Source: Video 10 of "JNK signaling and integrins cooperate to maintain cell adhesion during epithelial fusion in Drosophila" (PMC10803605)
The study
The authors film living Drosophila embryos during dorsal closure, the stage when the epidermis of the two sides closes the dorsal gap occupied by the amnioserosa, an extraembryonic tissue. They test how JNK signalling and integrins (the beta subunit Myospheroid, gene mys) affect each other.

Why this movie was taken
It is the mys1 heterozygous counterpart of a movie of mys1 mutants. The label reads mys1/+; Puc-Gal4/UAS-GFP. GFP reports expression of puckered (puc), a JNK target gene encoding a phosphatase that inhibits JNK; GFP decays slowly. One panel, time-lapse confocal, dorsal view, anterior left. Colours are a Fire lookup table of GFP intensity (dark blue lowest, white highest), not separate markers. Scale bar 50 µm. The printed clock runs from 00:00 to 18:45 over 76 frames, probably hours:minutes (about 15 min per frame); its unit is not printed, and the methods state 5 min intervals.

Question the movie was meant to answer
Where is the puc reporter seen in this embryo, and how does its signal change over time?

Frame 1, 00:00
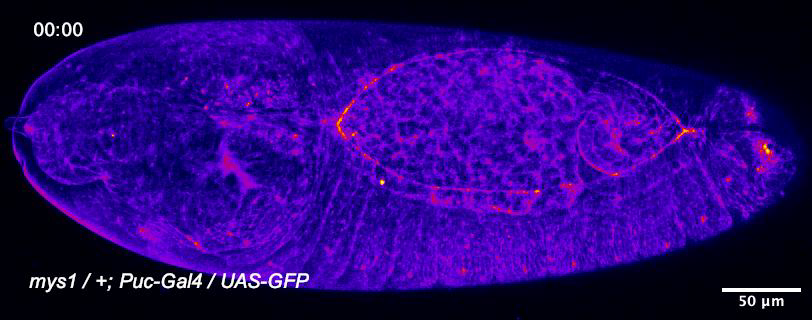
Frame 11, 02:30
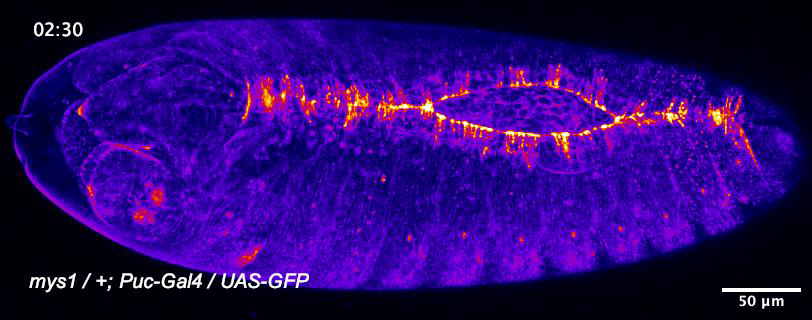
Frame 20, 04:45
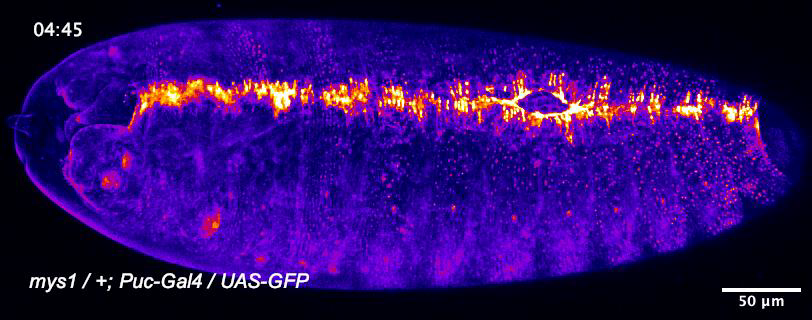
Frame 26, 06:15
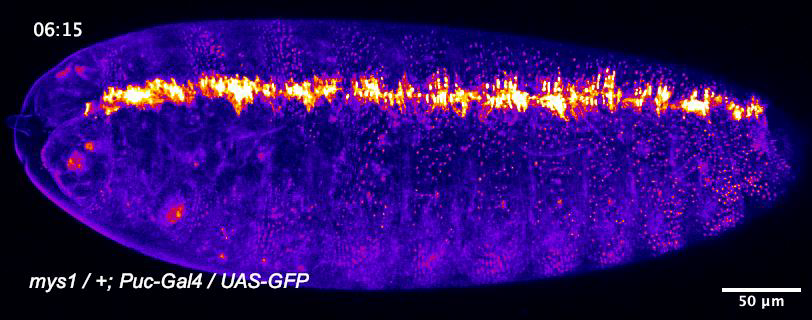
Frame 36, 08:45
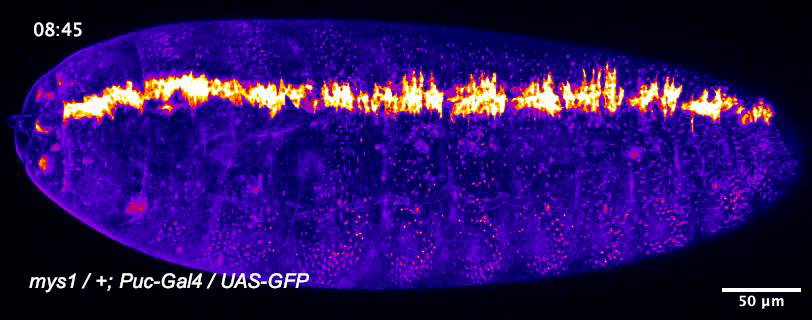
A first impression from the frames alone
Part of the signal looks like an actin or cortex label rather than puc-driven cytoplasmic GFP. Seen: at 00:00 the margin is a hair-thin line, not filled cells, and the amnioserosa shows a weak network of outlines. Dorsoventral streaks that look like filled cells appear only from about 00:45. Later, hair-like puncta arise across the lateral epidermis and fade. Known: the actin cable, cortical actin and epidermal hair precursors are all actin-rich. Inference: this embryo may carry a weak second label, such as the LifeAct-YFP used in the mutant counterpart, or show bleed-through or autofluorescence. The earliest margin line might then not report puc at all, and true puc reporter onset would be the filling of cells after about 00:45. Membrane-enriched GFP, or GFP in a thin slice of each cell, are alternatives.

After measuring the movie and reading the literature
Actin-like signal likely mixed into gene reporter movie
In one movie meant to show only where one gene is switched on in a closing fly embryo, part of the glow looks like actin-rich structures (tiny skin hairs, and perhaps the thin edge line) seen in the authors' actin-label movies, so the earliest "gene on" signal may not be gene activity.

The decisive tests (siblings without puc-Gal4, spectral separation, full genotype) cannot be run on these files. What follows concerns one embryo, and the source of the extra signal is inferred.

During dorsal closure, leading-edge cells carry an actin cable and express puc. Around fusion, flank cells build actin-rich hair precursors. Movie 10 is labelled as a puc reporter only, yet shows structures resembling all three.

The first frames show a line about 2 um wide. On the lower margin, 13 of 22 positions at frame 1 and 23 of 26 at frame 3 have a line without a brighter band behind it; bands increase to 11 of 28 at frame 5. The line doubles in brightness and becomes uneven (CV 0.17 to 0.47), unlike the LifeAct margin (0.20-0.25). An even line, later joined by patchy puc-driven signal, fits. But it is not proof: 6 of 22 positions have a band at frame 1, the band measure also scores amnioserosa folds, and integrin-GFP also draws a line here.

The puncta are the stronger evidence. They rise from 7.5 to 138 and fall to 9 per 10^4 um2, begin posteriorly and become short spikes. They occur in 4 of 4 movies with a stated actin label, with a full rise and fall in 3 of 4 (Movie 2 stays high), and no such wave occurs in the 1 movie without. Timing after closure matches Movie 1, roughly two hours. Fig 1 shows them with LifeAct, and published Utrophin imaging gives the same blob-spike-fade sequence (PMC4890672). puc-LacZ is a leading-edge signal, so ordinary puc activity does not explain flank hairs.

Source: Movie 11 carries LifeAct-YFP, mys1 stocks with LifeAct or Moesin-GFP were made, and Fig S4B omits LifeAct for Movie 11's genotype. An unlisted actin transgene is the simplest inference. Against it, amnioserosa equals epidermis in brightness (1.0 vs 1.8-2.4) and puncta are about half as dense. A leaky membrane or actin GFP fusion remains possible; dark nucleus-like holes in late cells fit a non-nuclear GFP.

Verdict: observation confirmed; hair precursors almost certainly visible; a second label likely but unproven; the early line an even call. Fig S4A's 13 h panel should not alone date puc onset. The later filled-cell signal is unaffected. This is a reporter caveat, not a biological discovery.

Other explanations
1. UAS-GFP is itself a membrane or actin fusion with leaky expression in the epidermis (0.25). For: variant not in Methods; dark nucleus-like holes argue against simple free GFP; weak amnioserosa signal; line and cells brighten together. Against: needs leak across the flank, where puc-LacZ is not seen; holes also occur in Movie 11 and in saturated cells.
2. Low free GFP filling hairs, or thin apical slices (0.08). For: cytoplasm fills protrusions. Against: puncta fade, and stand out over their own cell bodies.
3. Autofluorescence (0.05 for puncta; likely for some diffuse background). Against: cuticle signal should persist, puncta return to baseline by f45-49; Movie 6 has none, but settings differ.
4. Noise or compression: not supported, given a coherent time course; the phase-randomised null failed to separate dots at f31.
5. For the margin line only: true first puc expression in a thin slice of leading-edge cells (0.35), or a mixture. For: progressive brightening, patchiness. Against: 13 of 19 line positions at frame 1 and 23 of 25 at frame 3 lack a band behind. The line-to-band correlation (0.58 at f1) does not discriminate, since Movie 1 gives 0.61.

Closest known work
Nearest: PMC10803605 (source, opened): Movie 11 openly mixes puc-Gal4/UAS-GFP with LifeAct-YFP in one panel; Movie 10 looks similar but does not say so. PMC4890672 (opened, passages): F-actin predenticles form blobs (stage 14), spikes (15), then diminish (16), seen with Utrophin-GFP; same sequence, no puc reporter. PMC3071738 (opened, passages): actin-based denticle precursors at stage 15, fixed. PMC4256407 and PMC9148979: opened, nothing relevant found. What is left as new: only the caveat that Movie 10 / Fig S4A appears to contain such signal.

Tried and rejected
Upper-margin tracing left the true line, discarded, as was frame 9 lower. Phase-randomised null does not separate puncta at f31 (118 real vs mean 99.9, max 116), because it keeps dot-scale power. Orientation too weak to prove polarity. 'Filled band' is imperfect: LifeAct Movie 1 scores 15 of 27 positions, from amnioserosa folds, so the band measure is not puc-specific. Line-band correlation does not discriminate (0.58 vs 0.61). Movie 2 starts at 240 dots because cortical streaks are counted, and does not fall. Movie 8 counts may include some KTR nuclei; its amnioserosa ratio is unusable. Kurtosis in a check dominated by bright spots or text.

